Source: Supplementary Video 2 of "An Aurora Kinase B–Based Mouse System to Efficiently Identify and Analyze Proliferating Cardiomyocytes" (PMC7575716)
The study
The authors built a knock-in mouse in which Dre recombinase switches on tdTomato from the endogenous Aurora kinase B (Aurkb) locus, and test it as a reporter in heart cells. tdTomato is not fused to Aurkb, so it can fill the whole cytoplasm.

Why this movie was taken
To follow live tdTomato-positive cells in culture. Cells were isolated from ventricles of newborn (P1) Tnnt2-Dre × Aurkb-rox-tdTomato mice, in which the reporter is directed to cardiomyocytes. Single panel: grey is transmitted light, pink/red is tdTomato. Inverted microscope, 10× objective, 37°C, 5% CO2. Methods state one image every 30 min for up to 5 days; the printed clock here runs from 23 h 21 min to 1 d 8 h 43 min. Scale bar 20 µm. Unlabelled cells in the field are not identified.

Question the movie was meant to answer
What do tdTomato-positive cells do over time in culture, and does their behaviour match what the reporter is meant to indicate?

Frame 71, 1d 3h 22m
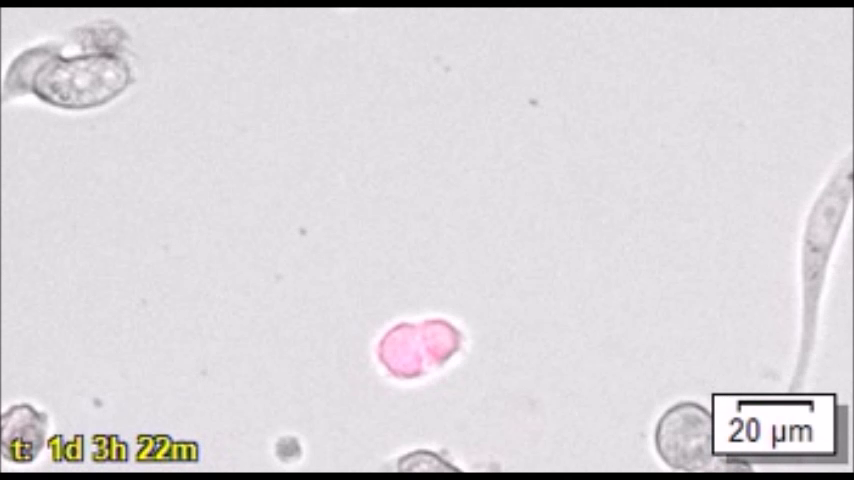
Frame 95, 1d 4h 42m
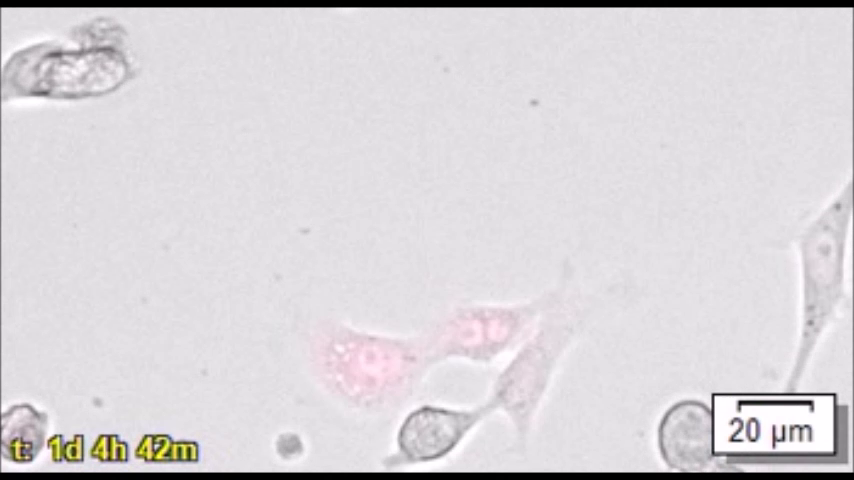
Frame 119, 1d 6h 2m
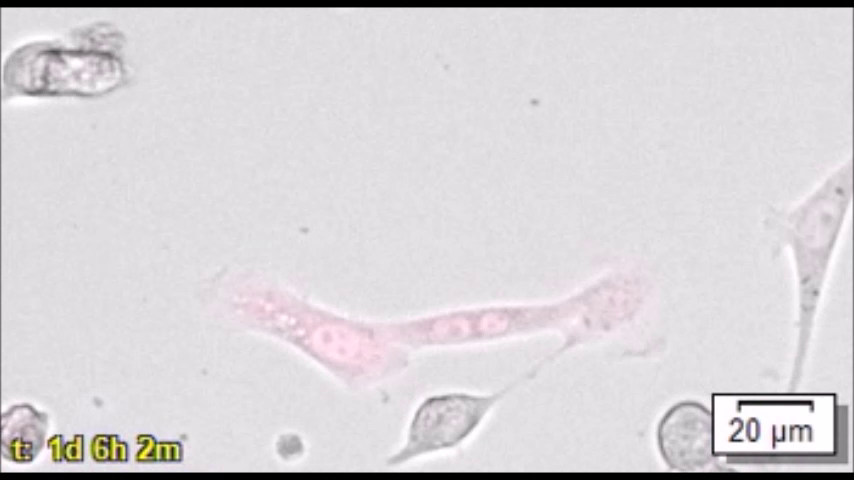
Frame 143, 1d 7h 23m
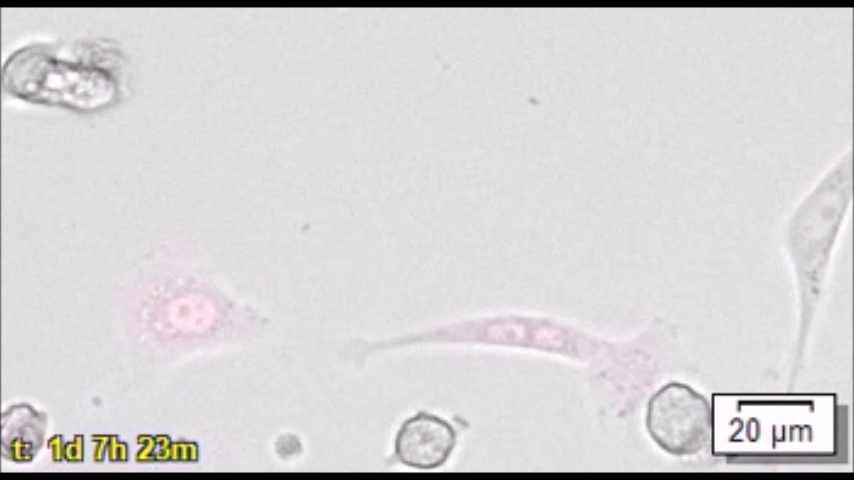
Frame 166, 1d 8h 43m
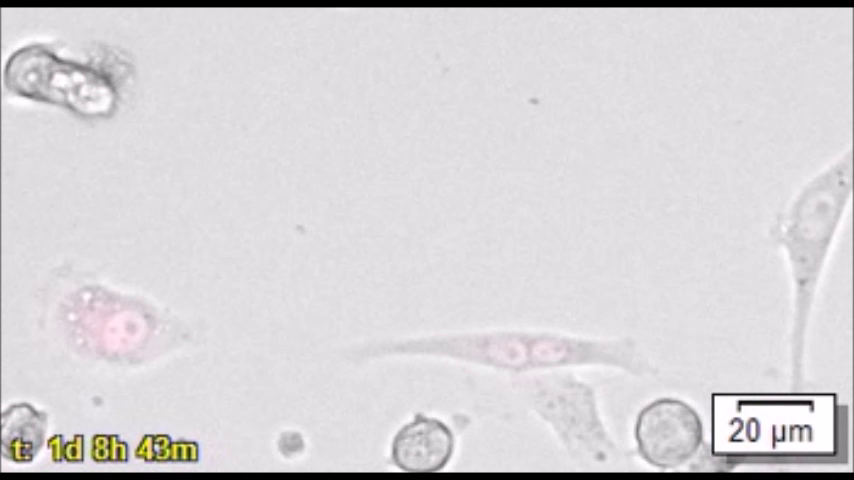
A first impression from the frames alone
A daughter carries two small nuclei even though its mother completed cytokinesis. Seen: at 1d 4h 42m the smaller daughter holds two pale bodies side by side. They separate by about 11 µm by 1d 6h 2m, each with its own nucleolus-like spot, and stay together in the strap after about 20 µm of bare substrate separates the daughters. Known: cardiomyocyte binucleation is usually attributed to failed cytokinesis of one bipolar division, which should not leave a separate mononucleate sister. Inference: three nuclei from one apparently mononucleate mother suggest multipolar segregation with only one furrow completing, a chromosome set split into two nuclei, or a tetraploid mother. If so, binucleation and cell division can come from the same mitosis. Reporter positivity and cell counts would then miss the abnormal product. The notes report a similar outcome in the study's other movie, which makes it more worth checking.

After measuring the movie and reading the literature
Heart cell divides, yet one daughter keeps two nuclei
In the one division filmed here, a newborn mouse heart cell split into two separate cells, and one of the two daughters appears to carry two small nuclei; why this happened was not tested.

The cause of this event cannot be tested here: no DNA, lamin or spindle marker was filmed, and images are about 80 minutes apart. What can be seen is the outcome. In the movie's one division, one of two daughters carries two pale, nucleus-like bodies in 4 of 4 images after mitosis.

The mother shows one nucleus in two of three images, including the last before rounding; the third shows pale patches that could not be outlined. At 1d 3h 22m the cell is round and furrowed, with unequal lobes. From 1d 4h 42m the strap-shaped daughter holds two bodies, 7.8 µm apart and then about 12 µm. Their reporter signal is nearly equal. The gap between them is darker than either, but only 7-17 grey levels darker than the dip inside the left body, so a thin bridge remains possible. The sister has one nucleus, and in the last two images bare substrate separates the daughters.

A flat, faintly pink neighbour without a clear nucleus touches the strap. When first seen beside it, an edge separates the two, both nuclei lie on the daughter's side, and its signal is a third of theirs; at the end it is apart and both nuclei remain. Overlap is unlikely. Fusion in the unseen interval is not excluded.

On mechanism the measurements disagree. The two nuclei sum to 0.75-1.0 of the sister's area, as if one daughter's share had split in two. A crude volume gives only 0.46-0.71, which would suit unequal segregation. Each is well below the sister in size, so three equal sets are unlikely. I lean slightly to a split share.

The other movie gives a partial repeat, in one division of a cell of unfixed type: a small mononucleate daughter and a large one with two unequal bodies, distinguishable in 5 of 8 enlarged images. There the binucleate daughter is the larger. Two chosen example movies give no frequency, and neither shows a normal division for comparison.

The paper prints this cell in Figure 2E1, both bodies visible, without comment, and scores only cytokinesis yes or no, 94.44% positive. It grants overestimation for another reason. The nearest paper opened follows human stem-cell-derived cardiomyocytes that divide or become binuclear. What is left as new is one mouse cell in which both outcomes seem to follow from one division: a new case of a known kind, and a reason to count nuclei in the daughters.

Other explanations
(1) A nucleus from another cell by overlap or fusion (~10%). For: a flat, granular, faintly pink cell without a clear nucleus touches the strap from 4h42. Against: at 4h42 an edge separates it and both nuclei lie on the daughter's side; its excess is 7.7 against about 22.8; at 8h43 it is separate (0.3) while both nuclei stay in the strap (8.1, 9.6). Fusion between 3h22 and 4h42 is not excluded. (2) Lobes of one nucleus (~10%). For: an unresolved bridge is possible at 10x, and the valley is only 7-17 levels deeper than the dip inside the left body. Against: valley in 4 of 4 images and spacing up to 12.8 µm. (3) Vacuoles or image artefact (~5%). Against: nucleolus-like spots, persistence over 4 independent images. (4) Binucleate or tetraploid mother: a possible upstream cause, so not added to the sum. Against two nuclei: one outline in 2 of 3 images; 0h41 is unclear. Tetraploidy untested.

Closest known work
Nearest opened: PMC8880351, live hiPSC cardiomyocytes; mono- and binuclear cells divide into two daughters, or become or remain binuclear. Same: division and binucleation followed live. Different: in the passages read, the outcomes are separate, with no mixed mononucleate-plus-binucleate pair. Left as new: one mouse case of that mixed pair. PMC5567176 (opened in part): neonatal rodent cardiomyocytes binucleate by failing abscission; no separate sister. PMC6721694 (opened in part): multipolar division and cytokinesis failure in heat-stressed cancer cells; same kind of abnormal mitosis, mixed outcome not found in passages read. Abstract only: PMC5355243, multipolar mitoses of binucleated intermediates; PMC11199590, multinucleation after the first mitosis of human embryos.

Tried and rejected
Automatic radial contours leaked into cell edges and were replaced by hand-fitted ellipses. The crude volume (area^1.5) is reported although it weakens the equal-half split; I give it less weight because the strap may flatten nuclei. The granular body as a third, anucleate daughter was considered: pale sheets near the mother at 2h02 and at lower left earlier suggest a migrating flat cell, but its track across 80 min gaps is not proved. A search for tripolar cardiomyocytes returned only electrode papers, so absence from print is weakly tested.

